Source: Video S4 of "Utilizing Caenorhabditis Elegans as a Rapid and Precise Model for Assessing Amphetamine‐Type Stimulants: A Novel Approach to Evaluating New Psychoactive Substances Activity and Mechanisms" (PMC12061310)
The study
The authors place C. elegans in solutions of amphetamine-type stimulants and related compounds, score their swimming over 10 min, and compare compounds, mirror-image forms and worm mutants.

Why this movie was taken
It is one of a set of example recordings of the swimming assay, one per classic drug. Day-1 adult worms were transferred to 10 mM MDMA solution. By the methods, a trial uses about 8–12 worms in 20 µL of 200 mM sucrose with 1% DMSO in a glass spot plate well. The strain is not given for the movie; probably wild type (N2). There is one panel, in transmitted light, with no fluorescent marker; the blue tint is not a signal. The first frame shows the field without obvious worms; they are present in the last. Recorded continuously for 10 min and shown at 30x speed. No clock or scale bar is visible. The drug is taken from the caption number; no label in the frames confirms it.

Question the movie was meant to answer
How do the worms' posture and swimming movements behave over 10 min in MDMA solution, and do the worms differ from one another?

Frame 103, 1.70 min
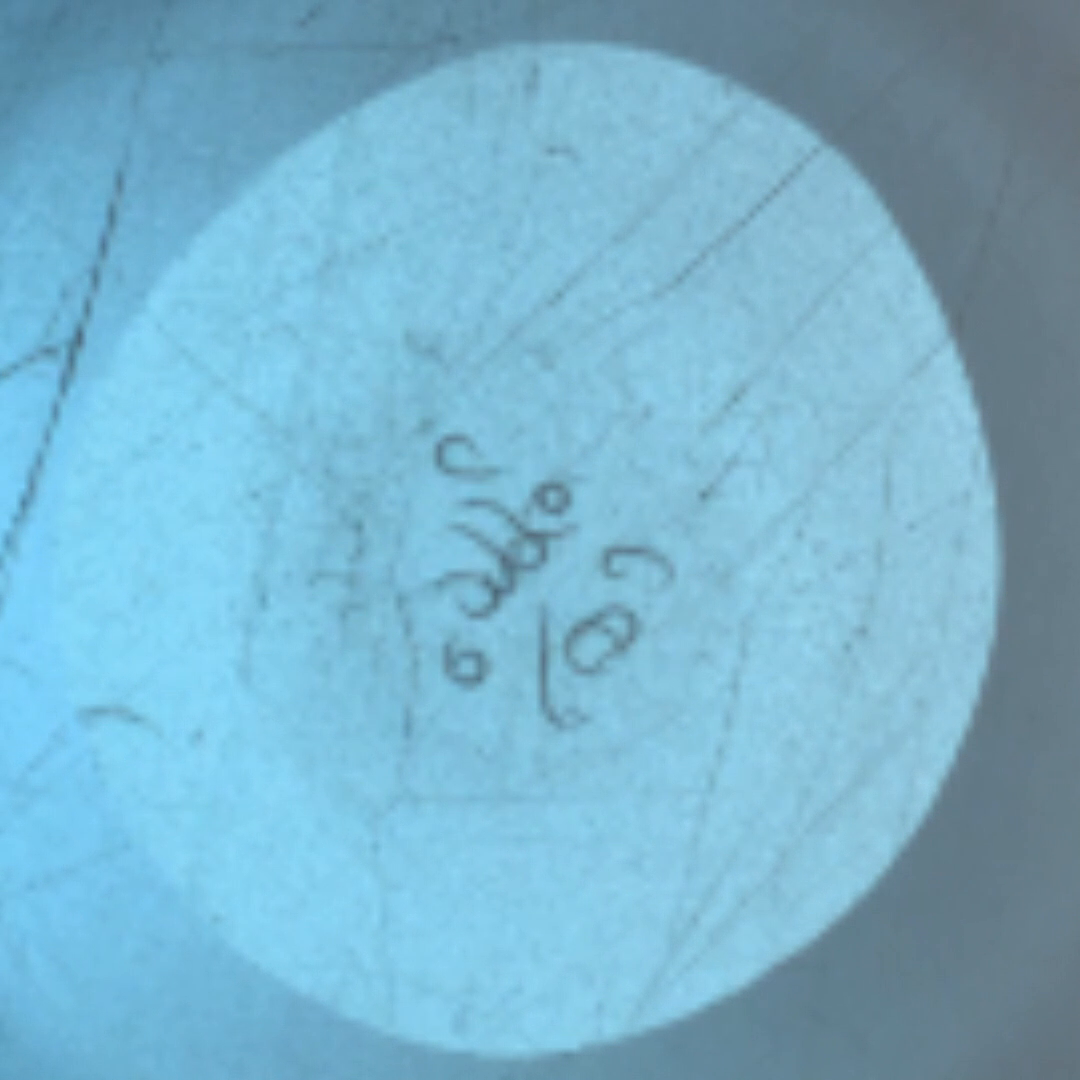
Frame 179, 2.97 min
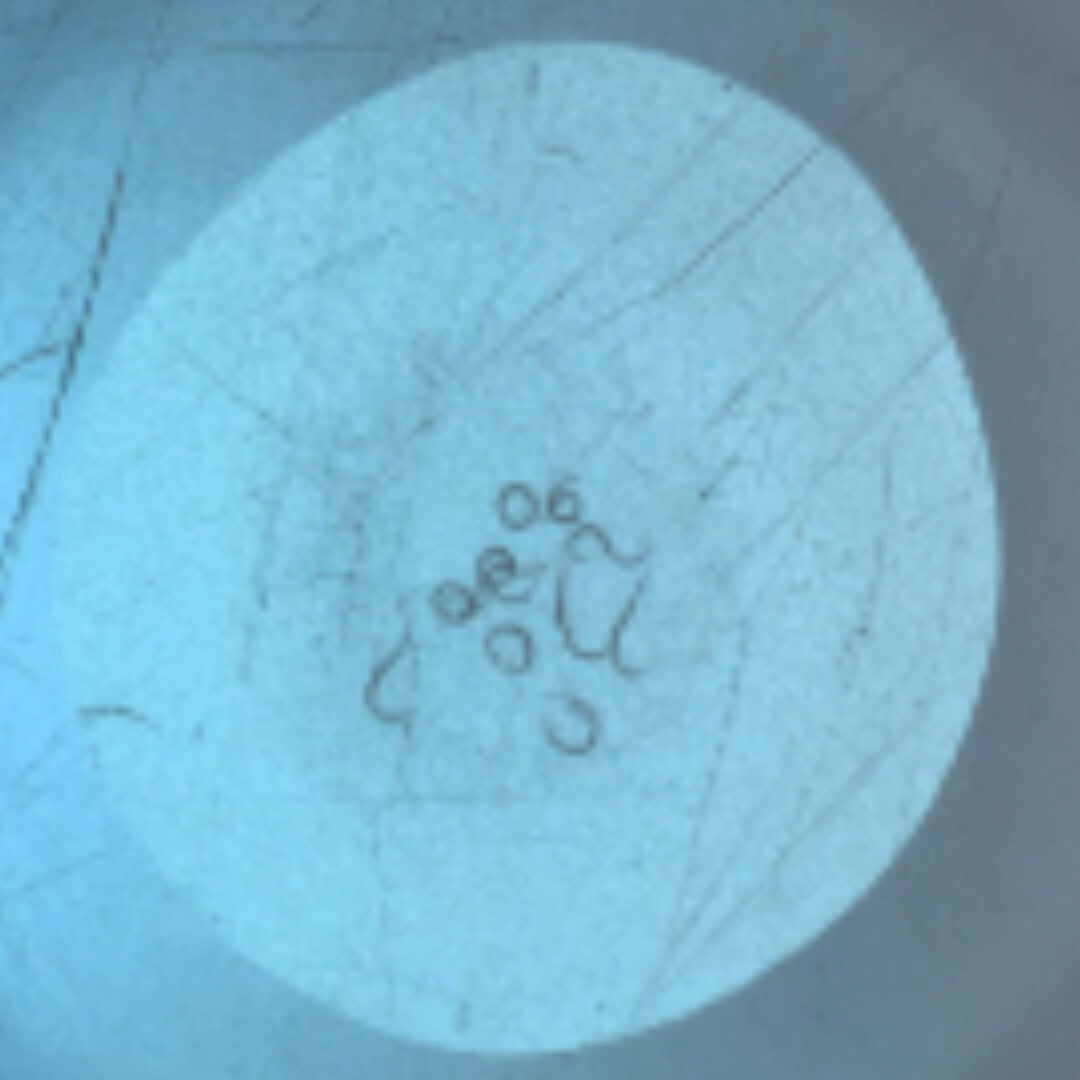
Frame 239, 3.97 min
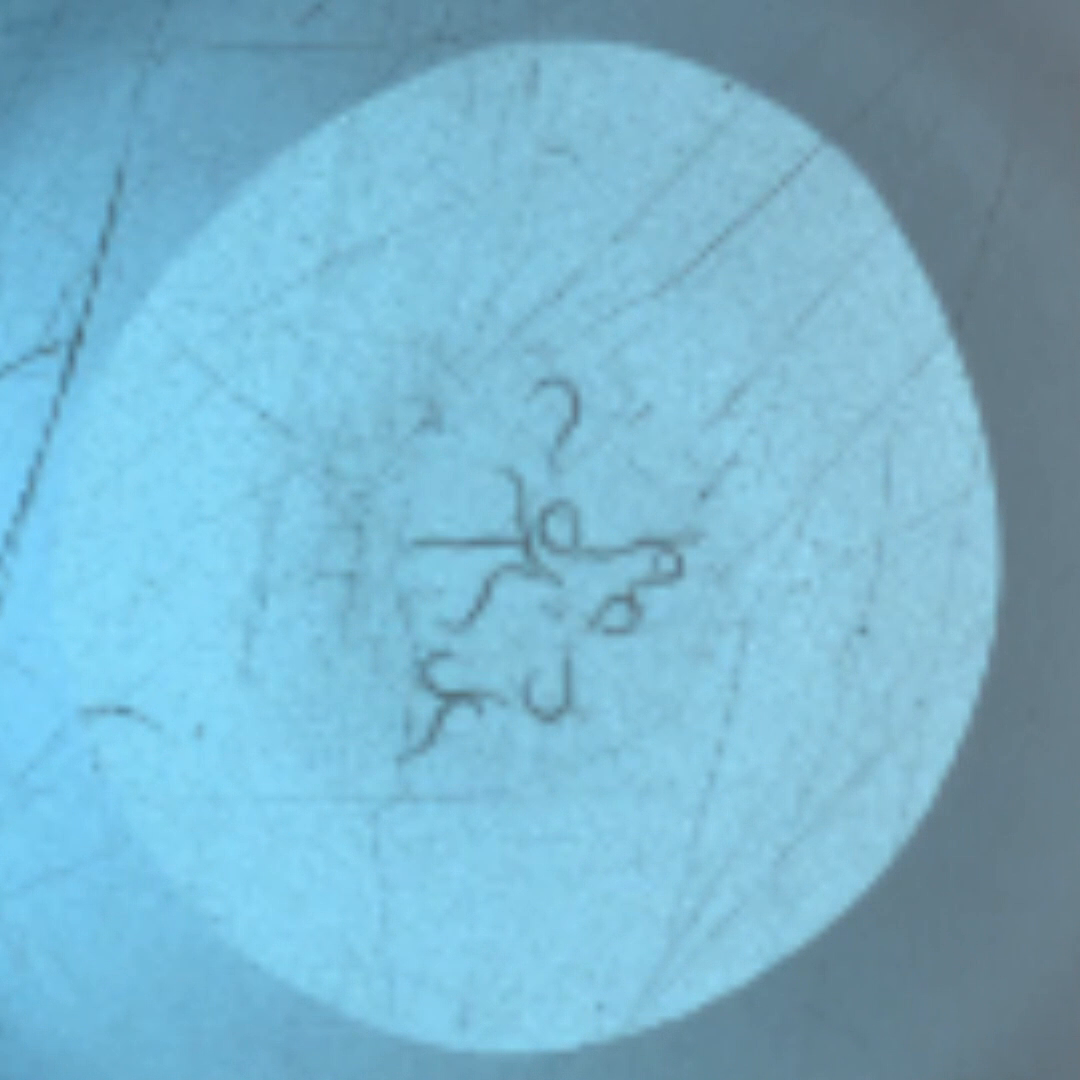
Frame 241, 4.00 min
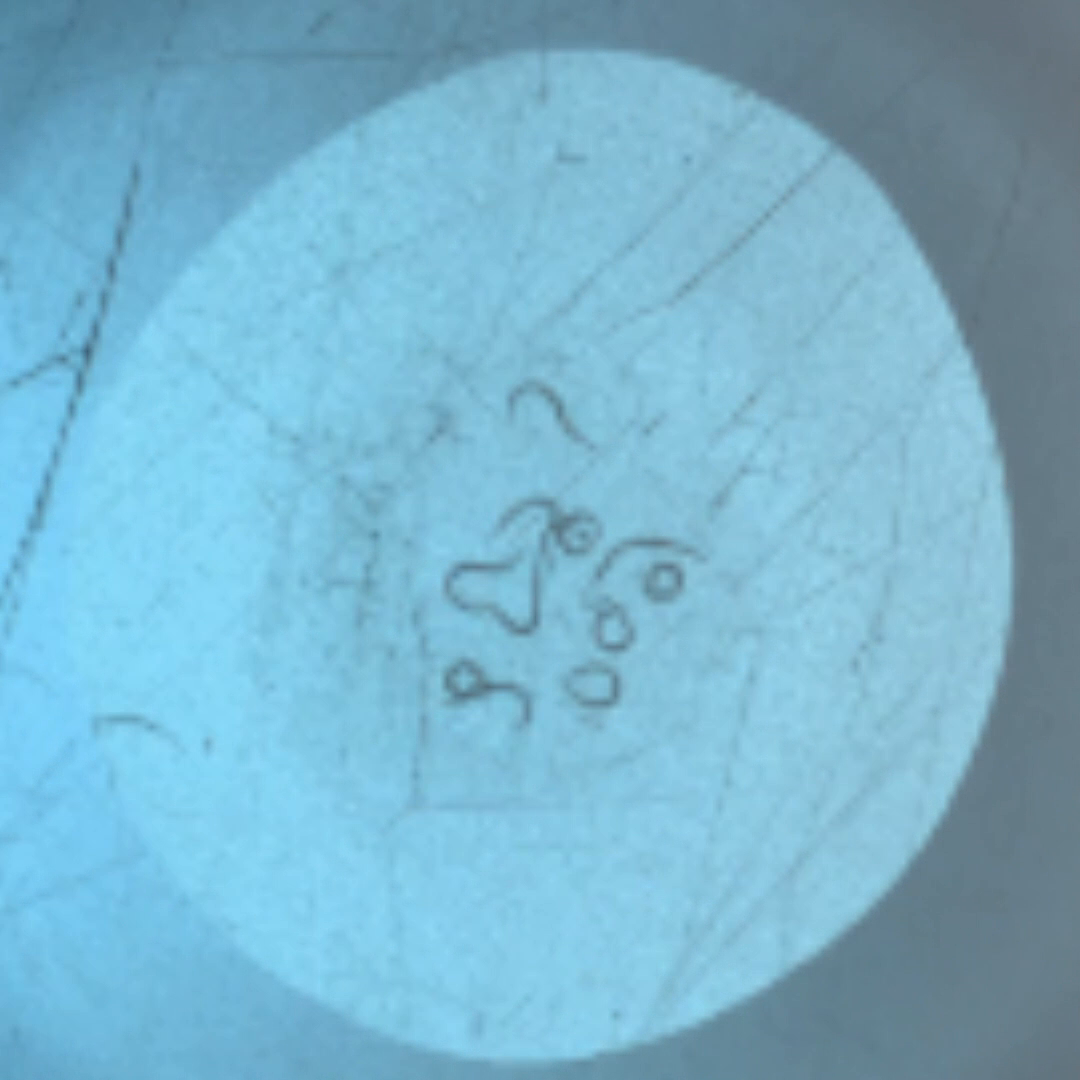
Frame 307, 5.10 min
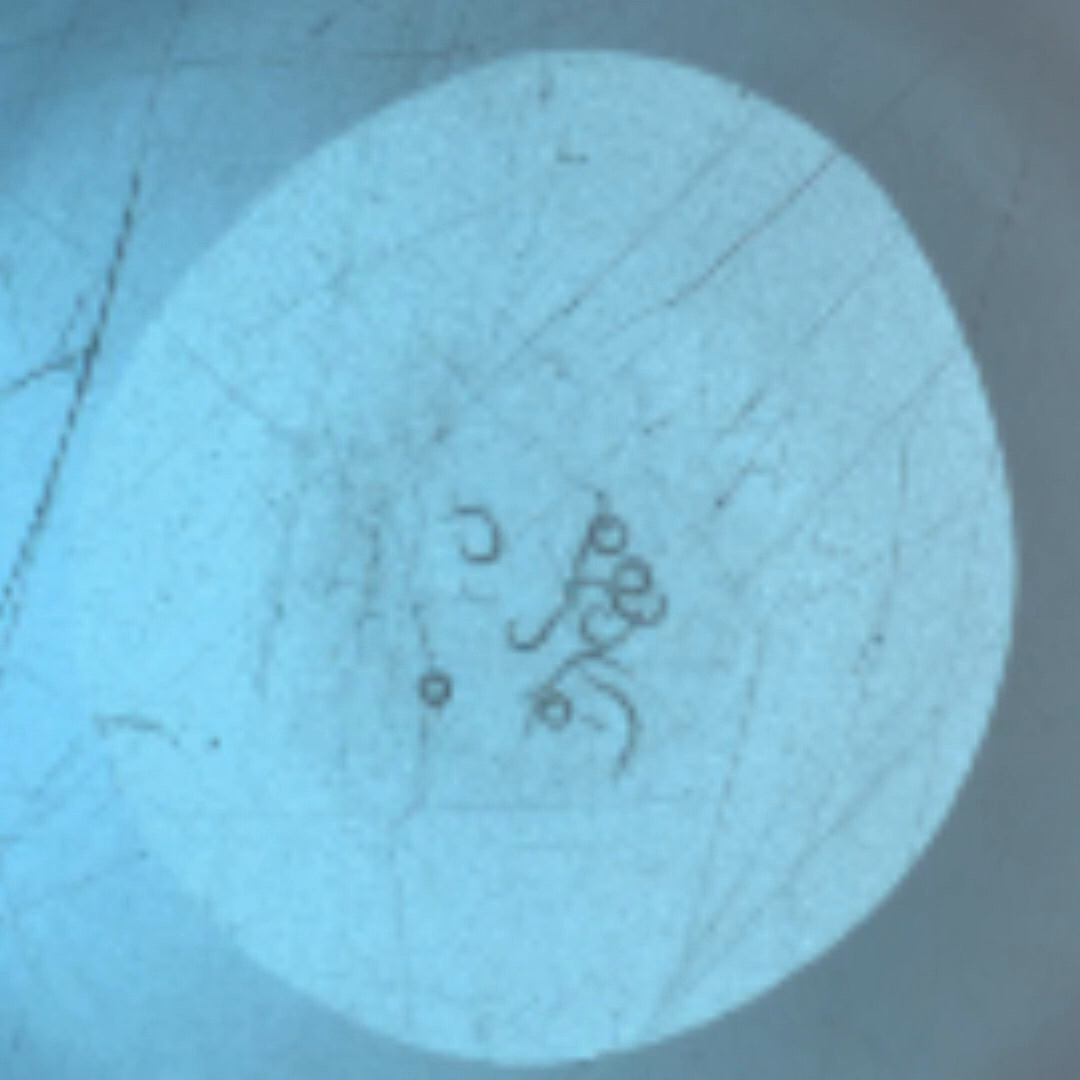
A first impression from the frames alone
Held coils seem to widen with time, while worms that still switch make small tight rings. Seen: the ring probably held by one worm is small and tight at 1.70-2.97 min, a loose spiral at 3.97 min and a clearly wider ring or open spiral from about 5.7 min to the end. The edge ring is small and dark at 5.10 min and wider at 9.13-10.00 min, with reversals (wide at 6.57, smaller at 7.70). Late rings in the middle of the group, in worms that still open and close, are often smaller (8.28, 9.42 and 10.00 min). Inference: tight rings may be active one-sided contraction, and wide still rings may be the same posture relaxing into coiled paralysis. That would be two successive states rather than one deepening coil, and it bears on the notes' open choice between sustained contraction and paralysis. Identities are only probable because of crossings, and two worms are few.

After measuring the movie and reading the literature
Some drug-held worm coils loosen over minutes
In an MDMA bath, two worms that could be followed while they stayed coiled opened from tight rings to wider rings over several minutes, and three of four held coils measured in a sister movie did the same.

No drug-free movie, touch test or muscle signal exists here, so the cause of what follows is untested.

Worms put in MDMA bend into rings. Most open and close again; a few stay coiled for minutes. The first reader thought held rings widen while switching worms stay tight, and read this as contraction giving way to coiled paralysis.

The widening is real in the worms that can be followed: two of two, out of roughly ten in the drop. After correcting one jump of the field, ring radius was measured with a detector checked on synthetic rings. The far-side worm's ring is 11 px in radius up to about 3.4 min, a spiral of 14 px at 4 min, 16.5 px at 5 min and 18-19 px from 6 min. Its neighbour goes from 11-14 to 17-18 px. The edge ring probably widens, but its identity has gaps. Straight worms keep the same length (133, 131, 132 px), so the coils lose turns, from about 1.9 to 1.1-1.2 by calculation.

Several measurements limit this. Only 7 of 15 linked MDMA segments widen, and some narrow. Late held rings are not significantly wider than late transient ones (15.9 v 14.1 px, p=0.20), and transient rings stay the same size, so 'switching worms make tighter rings' is not established. Late rings are not fully still.

In S3 (METH by caption), three of four followed rings widen, two of them isolated, though not smoothly; the fourth fluctuates. There 29 of 43 segments widen and 14 do not, and transient rings widen too, so the effect may not be special to held coils. In AMPH and MDA curls open to arcs, judged by eye. On agar four of five rings rise slightly and one failed.

Falling one-sided muscle tone is the simplest account, but weaker active bending fits as well. The far-side worm changes gradually, so two discrete states have little support.

The paper counts uncoordinated swimmers each minute and plots 100% at 10 mM MDMA from 1 min. The passages and supplement text read do not mention coil size; supporting figures were not seen as images. The nearest opened paper is the source itself. Searches found no report of coil widening under amphetamines, in openly licensed papers only. What is new is small: a measured loosening of a few held coils, from one movie per drug with conflicting labels.

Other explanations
1. Drift, zoom, focus or swelling: against, registration and constant straight-worm length; 0.03.
2. Identity swaps in the crowd: near frames 181-191 two small rings meet by H1. Against: isolated S3 rings A and B widen too. About 0.07 for H1, 0.1 for H2, 0.3 for the edge ring.
3. All coils widen with drug time, held or not: in MDMA transient rings do not (14.4 v 14.1 px), in S3 they do (11.5 to 13.9, p=0.007). Against in MDMA, live in S3.
4. Weaker but still active bending instead of relaxation: not distinguishable here; late rings still move; 0.3.
5. Crowding, tilt or contact with other worms: H2 lies inside another worm's arc from about frame 345, so possible for H2; against, S3 rings A and B lie apart from the group; 0.1.
6. Selection: worms that stay visible as rings may be the ones whose coil is easy to follow; cannot be excluded with two worms.

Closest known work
Nearest opened: PMC12061310 (the source): same worms, drug and movies, percentage paralysis only. Left as new: the measured loosening of a few held coils. Also opened: PMC3411251 (SWIP in dopamine mutants; no match for coil, curl, posture, straight, rigid or flaccid); PMC13368920 (review; SWIP from raised dopamine, no coil widening in passages returned); PMC9021882 (diethylcarbamazine: transient flaccid paralysis in C. elegans, spastic in Brugia; same contrast of contraction and flaccidity, other drug, no coil time course). Not opened, listing only: PMC7252333 (serotonin-induced paralysis), PMC5030097 (resolving coiled postures), PMC2691951 (cocaine and locomotion).

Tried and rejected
First detector: too slow, and accepted false wide rings between worms. Pooled radius by minute: contaminated, not used. Edge-ring tracking lost the ring. H2 backward track mislinked before frame 270. Within-segment trend: null in MDMA (7 of 15, p=0.89), positive in S3 (29 of 43, p=0.006), segments not independent. Held v transient late: not significant in MDMA (p=0.20) or S3 (15.3 v 13.9 px, p=0.08). Agar rings at native scale sat at the detector floor; repeated on 3x enlarged crops, where ring e failed. AMPH: too few detections in weak contrast, judged by eye. One script failed on a formatting error.

